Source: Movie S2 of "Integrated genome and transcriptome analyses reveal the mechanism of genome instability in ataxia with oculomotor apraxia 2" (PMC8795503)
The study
The authors ask what happens to the genome and to transcription when SETX, an RNA/DNA helicase mutated in the neurodegenerative disease ataxia with oculomotor apraxia 2, is missing. They use patient-derived cells, knockout human and mouse cells, and siRNA knockdown.

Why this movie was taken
It follows living cells as a complement to counts made in fixed cells. Human U2OS cells stably express GFP-tagged mouse 53BP1, a DNA damage-response protein; the grey-scale signal shows where this protein is. The cells were treated with SETX siRNA; Movie S1 is the matching control siRNA movie. Imaging was set up about 36 h after siRNA transfection. There is a single panel, with about 300 distinct frames. The frame interval, total duration and scale are not given in the text available, and no clock or scale bar is visible in the first and last frames.

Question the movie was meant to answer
In cells treated with SETX siRNA, how do the distribution of GFP-53BP1 and the appearance of the nuclei behave over time?

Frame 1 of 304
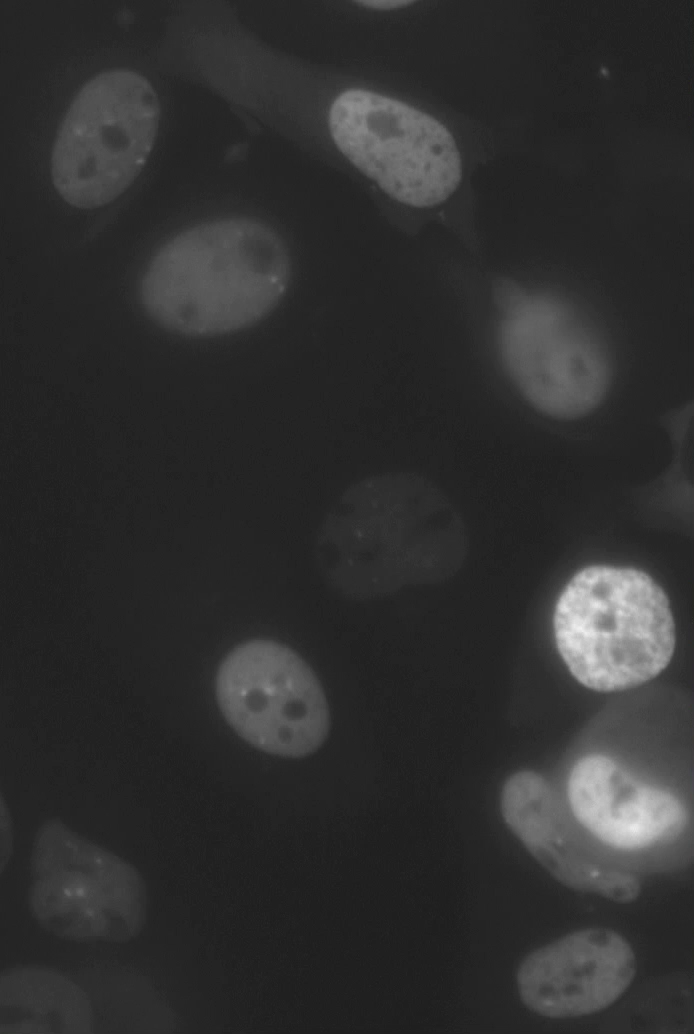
These U2OS osteosarcoma cells carry GFP-53BP1, a chromatin-binding repair protein that normally roams the nucleoplasm. At a double-strand break, RNF168 ubiquitinates histone H2A around the lesion, and 53BP1 docks there by reading that mark together with H4K20 methylation, so diffuse protein condenses into a focus. In other work, larger 53BP1 bodies in G1 cells shelter DNA left under-replicated in the previous cycle, and foci largely disperse in mitosis, when 53BP1 recruitment is blocked. SETX is thought to unwind RNA/DNA hybrids and help end transcription. The experiment asks whether depleting it lets damage accumulate, perhaps through transcription colliding with replication, and whether nuclei then divide or keep their shape abnormally.

About 36 h after siRNA, all the clearly visible cells are in interphase: 53BP1 fills their nuclei and is excluded from dark nucleoli. Several nuclei already hold a few small foci, clearest in the mid-field oval nucleus and the angular one at lower left, so some damage sites are marked. The brightest nuclei show mottled, chromatin-like texture without distinct foci; they probably express more transgene, which could mask small foci. One nucleus is long and constricted, and its neighbour is kidney-shaped, possibly from earlier faulty division, although U2OS nuclei are often irregular. One frame cannot attribute any of this to SETX loss.

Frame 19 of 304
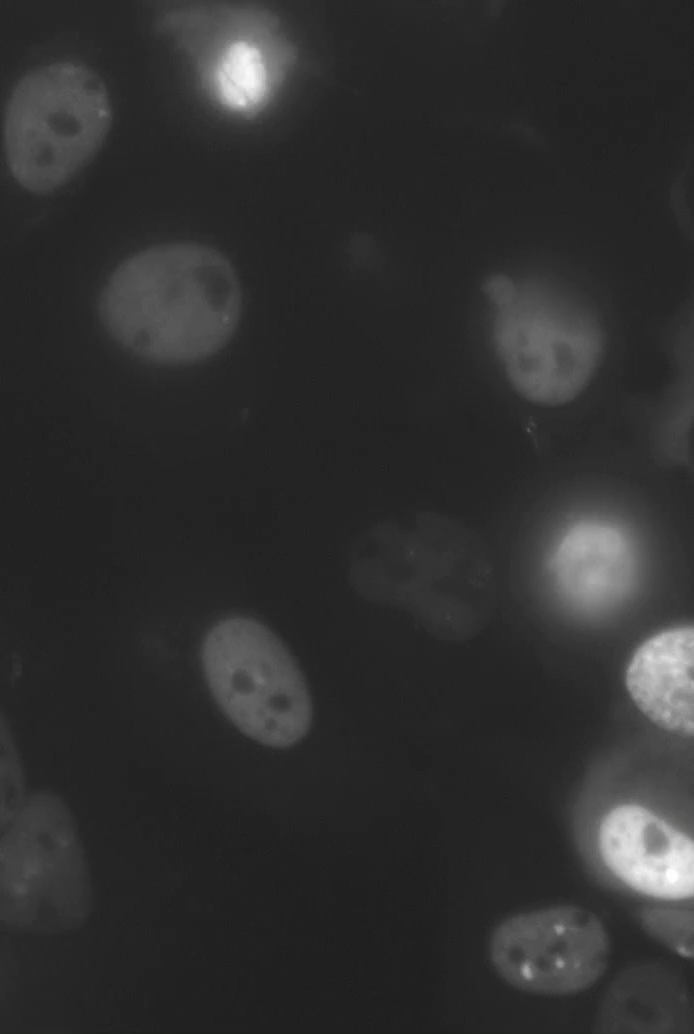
Individual nuclei are now gaining and losing marked damage independently. The oval nucleus at the lower right builds a few bright 53BP1 foci that appear early, grow and persist, so lesions there keep recruiting the protein, through either ongoing breakage or slow repair. The mid-field oval nucleus goes the other way: its small foci fade to almost nothing while its diffuse pool remains, consistent with repair, though foci can also drift out of focus.

Nuclear shape is changing too. The dim nucleus deepens its notch until it looks lobed without any visible mitosis, probably through cytoskeletal force on a pliable envelope. A neighbour keeps a rounded knob holding 53BP1, possibly a bleb or micronucleus.

Late in the interval, the strongly expressing upper cell, which had briefly shown bright spots, seems to be replaced by a compact, intense body crossed by dark lines. That suggests rounding for mitosis or a shrinking, dying nucleus. Another rounded, out-of-focus cell appears near the lobed nucleus; its origin and fate are unclear.

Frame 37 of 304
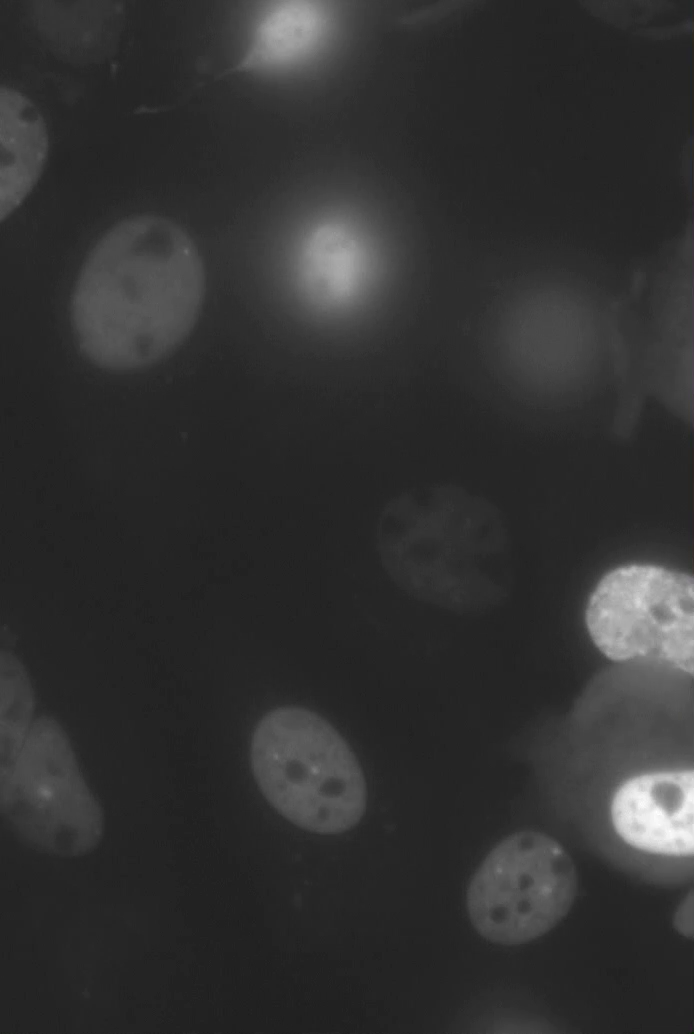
The damage marks prove reversible. In the lower-right oval nucleus, the bright 53BP1 foci hold until about frame 22, then thin out and almost vanish by about 30 before a few small ones form near its edge. The diffuse pool and nucleoli stay sharp throughout, so defocus alone is an unlikely cause; 53BP1 probably leaves as lesions are repaired and docks at new ones. The mid-field nucleus also regains small foci.

The cell with the knobbed nucleus rounds up. Its chromatin turns granular around frames 26 to 27, as in prophase; at 28 its nucleoli disappear and 53BP1 becomes smooth across a larger disc, which then blurs. This fits mitotic entry, with envelope breakdown releasing 53BP1 into the cytoplasm, though detachment or death remains possible.

The dim lobed nucleus rounds out and then notches again, supporting reversible mechanical deformation. The compact upper cell bubbles with round surface blebs around frames 22 to 24, then smooths and keeps only a thin tail, without visible daughters or fragments. Blebbing can accompany a violent contraction or early apoptosis, so its fate stays open. The other rounded cell is lumpy and probably loosely attached, having shifted abruptly toward it.

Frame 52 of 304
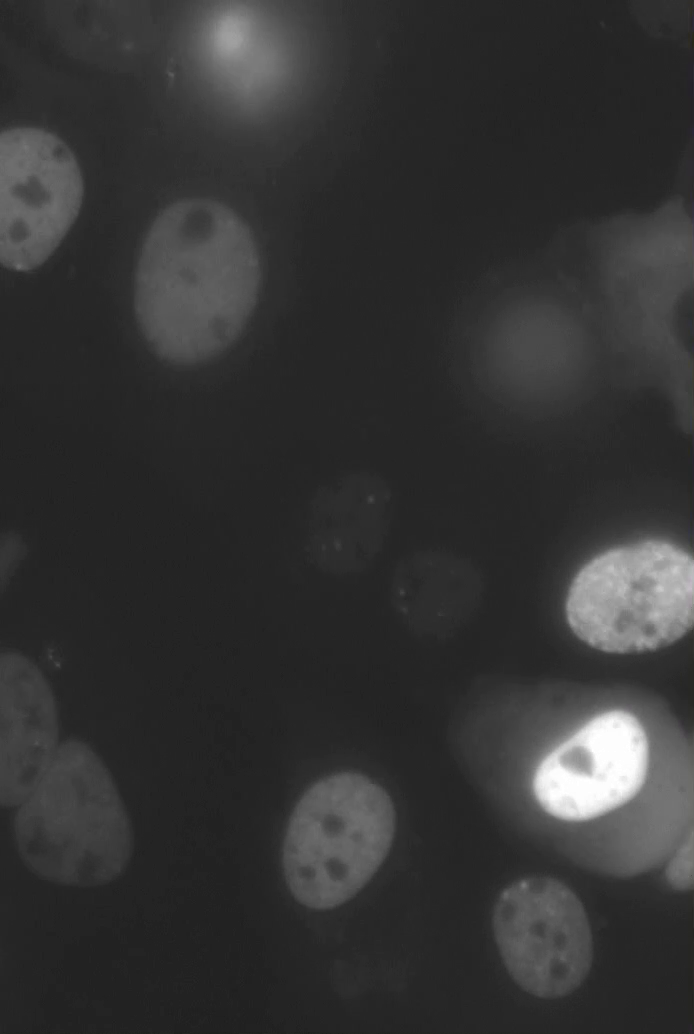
The dim lobed cell completes mitosis, so its odd nuclear shape did not stop it dividing. Its notched nucleus loses its nucleoli and edges as 53BP1 spreads evenly through a larger, rounded cell, as expected after envelope breakdown. Two small daughter nuclei then re-form side by side, and by the end of the interval both carry several 53BP1 foci. These are probably G1 bodies on DNA left under-replicated by the mother, since 53BP1 can dock again after mitotic exit. SETX loss could promote such inherited damage, but unperturbed U2OS cells also form these bodies.

The previously rounded cell remains a blurred disc while this neighbour rounds and divides. That weakens my reading of ordinary mitosis there and favours mitotic delay, detachment or death.

Elsewhere, the lower-left nucleus loses its bright focus, while the lower-right nucleus retains foci near one pole. The brightest cell keeps an intact nucleus despite cytoplasmic 53BP1, probably overflow from high expression.

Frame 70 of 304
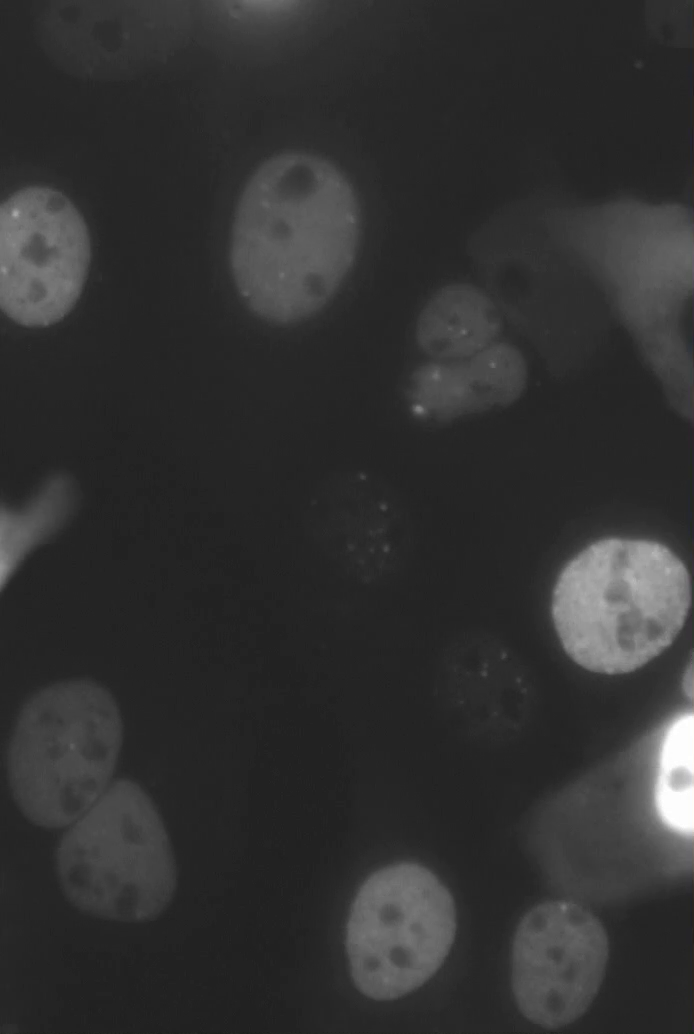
The cell that has stayed rounded since about frame 28 was in mitosis and now leaves it abnormally, about 30 frames later, against about five for its dim neighbour; my lean toward detachment or death was wrong. Around frame 59 its disc cleaves, so cytokinesis at least begins, but the contents are shared unequally. One part holds two small, ragged nuclei, clear by frame 62: an oval one pressed against a lobed one, both gaining nucleoli as their envelopes re-form. The other part flattens into a smooth, dim sheet holding only a small round spot that excludes 53BP1, probably a tiny nucleus not yet importing it, though a vacuole is possible. Long mitosis followed by this outcome fits a multipolar spindle or badly skewed segregation, which the movie cannot separate without a DNA marker. 53BP1 gathers into foci, brightest at the lobed nucleus's tip, suggesting damaged DNA there.

The two dim daughters move apart, enlarge and gain foci, from a few to roughly ten each. That fits G1 bodies maturing on inherited lesions, though flattening also brings more of them into focus. Abnormal division and damage now coincide, but only the control movie can link them to SETX loss.

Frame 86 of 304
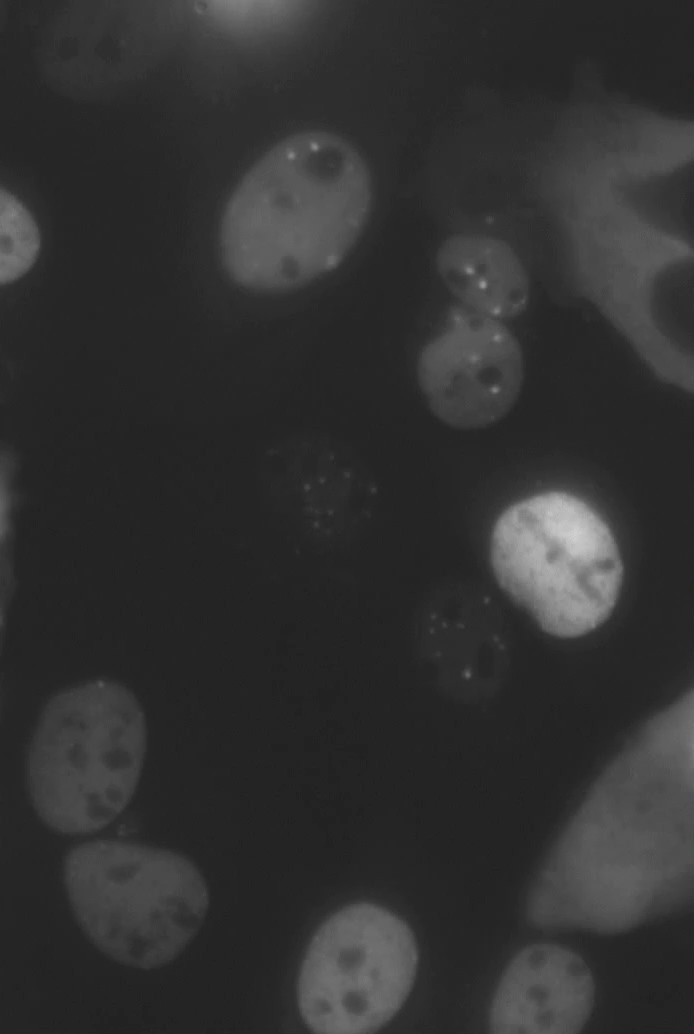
The two nuclei left by the abnormal mitosis settle into interphase while their DNA damage marks strengthen. 53BP1 condenses into several bright foci in each, and both expand and regain rounder outlines as the envelope fills out. The lobed nucleus loses its long shape and turns; its bright tip dims, and a small bump remains where the pair meet. They stay in contact and shift together, which fits two nuclei sharing one daughter cell, though sisters in separate cells can also remain adjacent.

The dim sheet beside them, the other product of that cleavage, stays distinct from the much brighter cell next door. Its round, 53BP1-excluding spot persists through the first half of the interval, then loses contrast, and a single 53BP1 speck appears there by about frames 82 to 86. This suggests a tiny nucleus slowly starting to take up the reporter, with one marked lesion.

The large oval nucleus above builds foci beside its nucleolus and along its rim without dividing, so these lesions probably arose in interphase, perhaps during replication. The dim daughters keep their foci, one brightening, as expected of G1 bodies. The touching lower-left pair stays nearly focus-free, showing that the damage is uneven between cells.

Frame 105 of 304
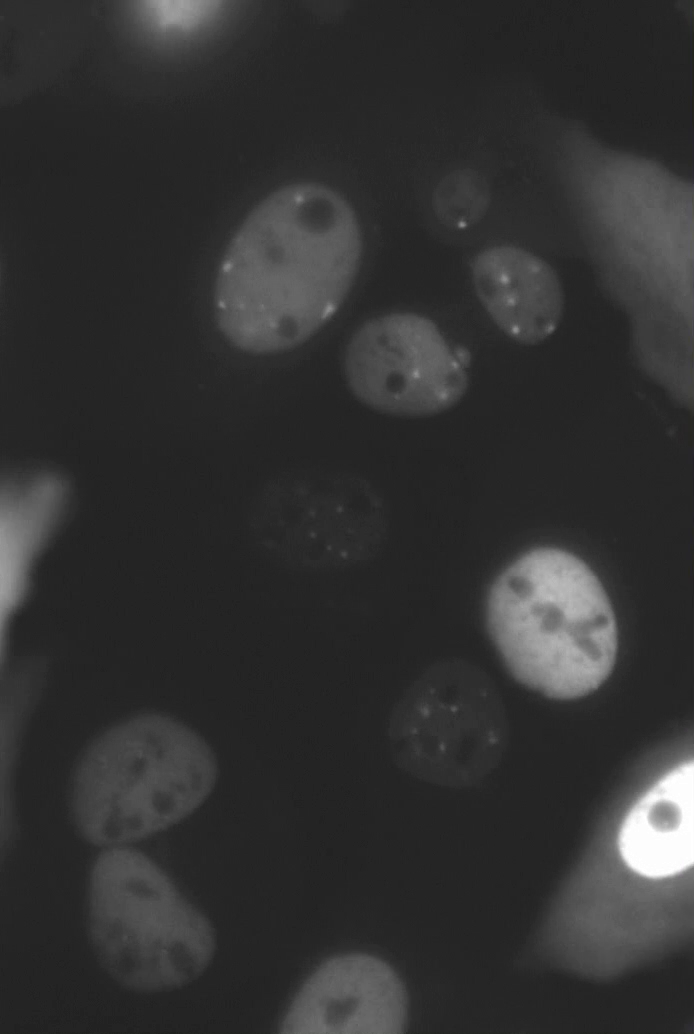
The abnormal mitosis proves to have left a third nucleus. In the dim sheet beside the pair, a small, round nucleus fills with 53BP1 from about frame 92, where the excluding spot had been, and carries one bright focus at its rim. The uptake comes long after its siblings re-formed and is weak, as expected if a small, poorly formed envelope imports slowly; movement into focus could contribute. This supports a multipolar or badly segregated division.

The two larger nuclei part around frame 95 and drift separately. That weakens the idea that they share one cell, although nuclei within one cytoplasm can also move apart.

The bump between the pair stays with the formerly lobed nucleus as a cluster of tiny 53BP1-containing buds, probably micronuclei or blebs holding mis-segregated chromatin. Foci persist in both nuclei.

The dim daughters keep expanding without clearing their foci, so their lesions remain marked well into interphase. The large oval nucleus keeps shifting foci along its rim, while the lower-left pair remains almost focus-free.

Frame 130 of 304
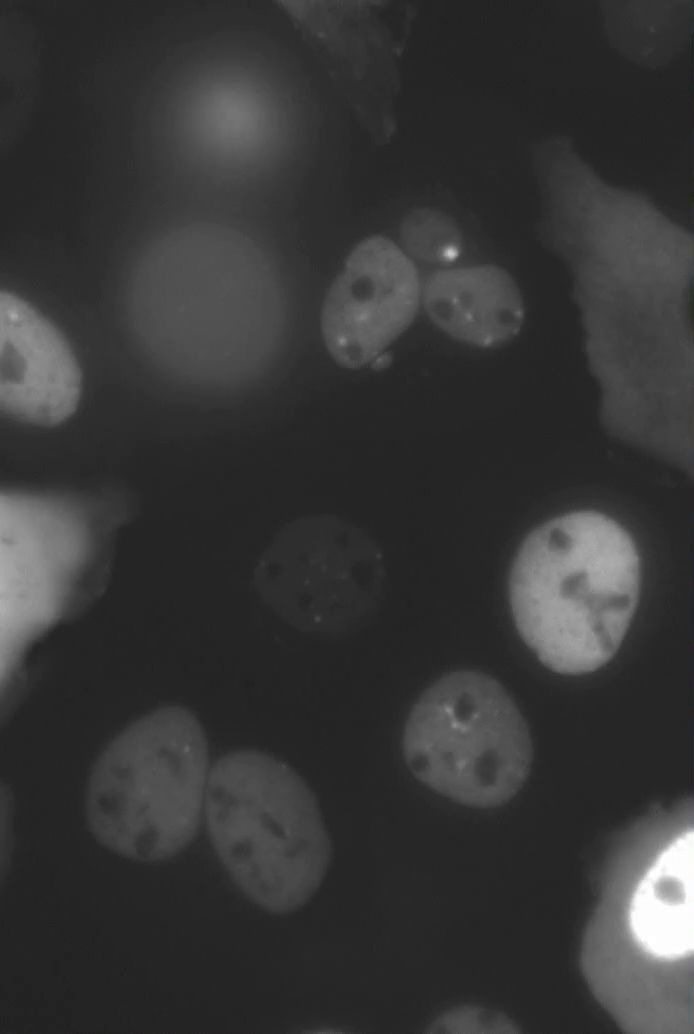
The large oval nucleus enters mitosis after its damage marks thin out. Most of its rim foci are gone by frame 122, then its nucleoli blur at 126, and from about 128 53BP1 fills a smooth, rounded disc, as expected after envelope breakdown. The foci faded before rounding, so some lesions were probably repaired beforehand, though others may be carried through unmarked.

The three nuclei from the abnormal division draw back together with their micronucleus-like bud. The cleavage that separated the smallest may have regressed, leaving one shared cytoplasm, though separate cells could also crowd together. The smallest nucleus's single focus becomes much larger and brighter, suggesting damage it cannot readily resolve.

The dim daughters diverge: one's diffuse 53BP1 rises steadily, probably through transgene expression, while its sister stays dim. The brightening daughter gathers many of its foci around one nucleolus while others remain scattered. G1 bodies typically dissolve as S phase proceeds; damage near ribosomal DNA, rich in RNA/DNA hybrids, is possible but unproven.

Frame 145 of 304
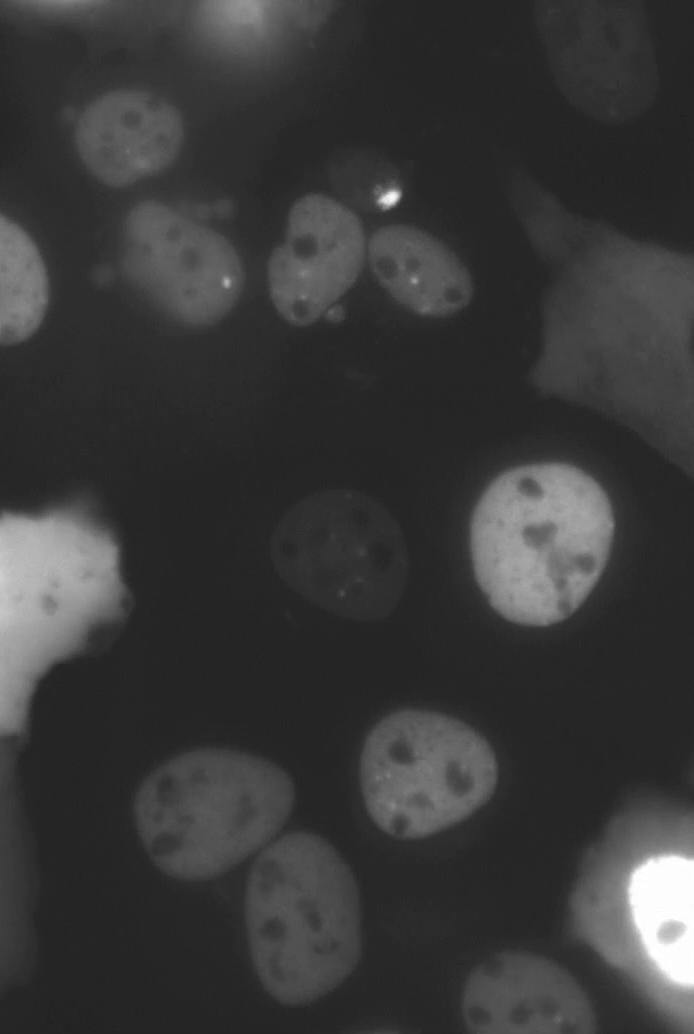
The large oval cell completes mitosis promptly, within roughly ten frames of rounding, unlike the neighbour that stayed rounded far longer. Its disc elongates and splits, and two nuclei flatten into view with nucleoli, showing that their envelopes have re-formed and re-imported 53BP1. The lower daughter already carries one bright focus, probably a G1 body on inherited damage. Small 53BP1-containing buds lie beside it, with a faint one by its sister; these may be micronuclei from lagging chromatin, but without a DNA marker they could be cytoplasmic blebs.

In the smallest product of the abnormal division, the focus swells into a lumpy cluster as the diffuse pool dims. Extensive damage may be soaking up free 53BP1, or a leaky envelope may be losing it while chromatin-bound protein stays.

The brightening daughter disperses its perinucleolar foci to a few faint specks, so that damage was transient, while its dim sister keeps several. The lower-left pair forms only brief, faint foci.

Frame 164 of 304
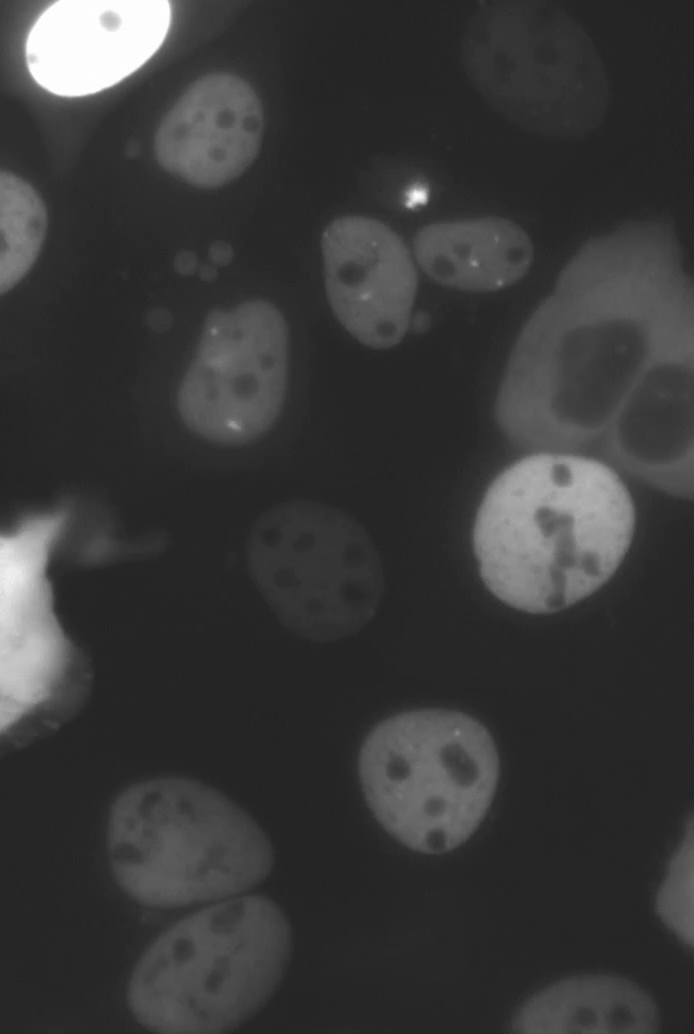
A cell that holds 53BP1 in its cytoplasm rather than its nucleus appears to divide. It is still spread at frame 155, a blurred ball at 158, and by 164 two dark nuclei sit in adjoining bright cytoplasm. Rounding was brief, so mitotic delay is not universal here. Both nuclei still exclude the reporter, probably because this clone's fusion protein is not imported, so missing foci there say nothing about damage.

The lower daughter of the large oval cell gains a second cluster of foci as it moves away, leaving several round, focus-free bodies behind. Their separation argues against attached nuclear buds and favours micronuclei, though cytoplasmic fragments remain possible. The smallest product of the abnormal division loses almost all its diffuse 53BP1 while its bright cluster stays, consistent with a failing envelope or sequestration.

The dim daughter's foci vanish by about frame 155, and the nucleus below it loses most of its specks, so many lesions resolve in interphase. The two larger nuclei from the abnormal division keep theirs.

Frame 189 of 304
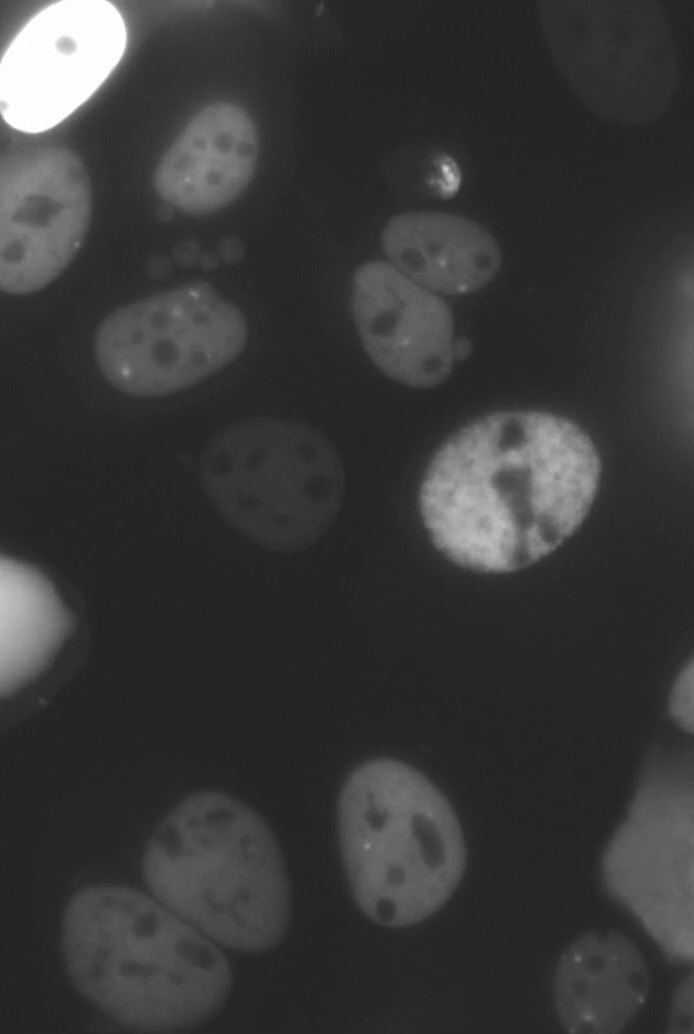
The two cells with cytoplasmic 53BP1 collapse together, about ten frames after their mother cleaved. Both are flat at frame 168, but by 170 they have pulled into lumpy, blebbing masses that then blur out of focus. So violent a retraction fits apoptosis soon after division, though detachment or another rounding is possible; the shared timing suggests that the sisters are still linked or inherited the same fault.

The cell at the lower right edge instead divides promptly. It is a blurred ball by 168, small nuclei return by about 177, and the clearly visible daughter soon carries several foci, probably on inherited lesions, as after the earlier divisions.

The large, strongly expressing nucleus beside the dim sisters, mottled at the start of the movie, turns granular by 189 while its nucleoli persist, probably as chromatin condenses in late G2 or early prophase. It enters this state with almost no visible foci. The brightening daughter below it stays in interphase and drifts toward the lower-left pair.

In the smallest product of the abnormal division, the 53BP1 cluster breaks into a grainy crescent, suggesting that damaged chromatin is rearranging or degenerating. Its two larger companions press together, their foci fewer and dimmer, so some lesions are probably resolving. The round, focus-free bodies between the large oval cell's daughters persist.

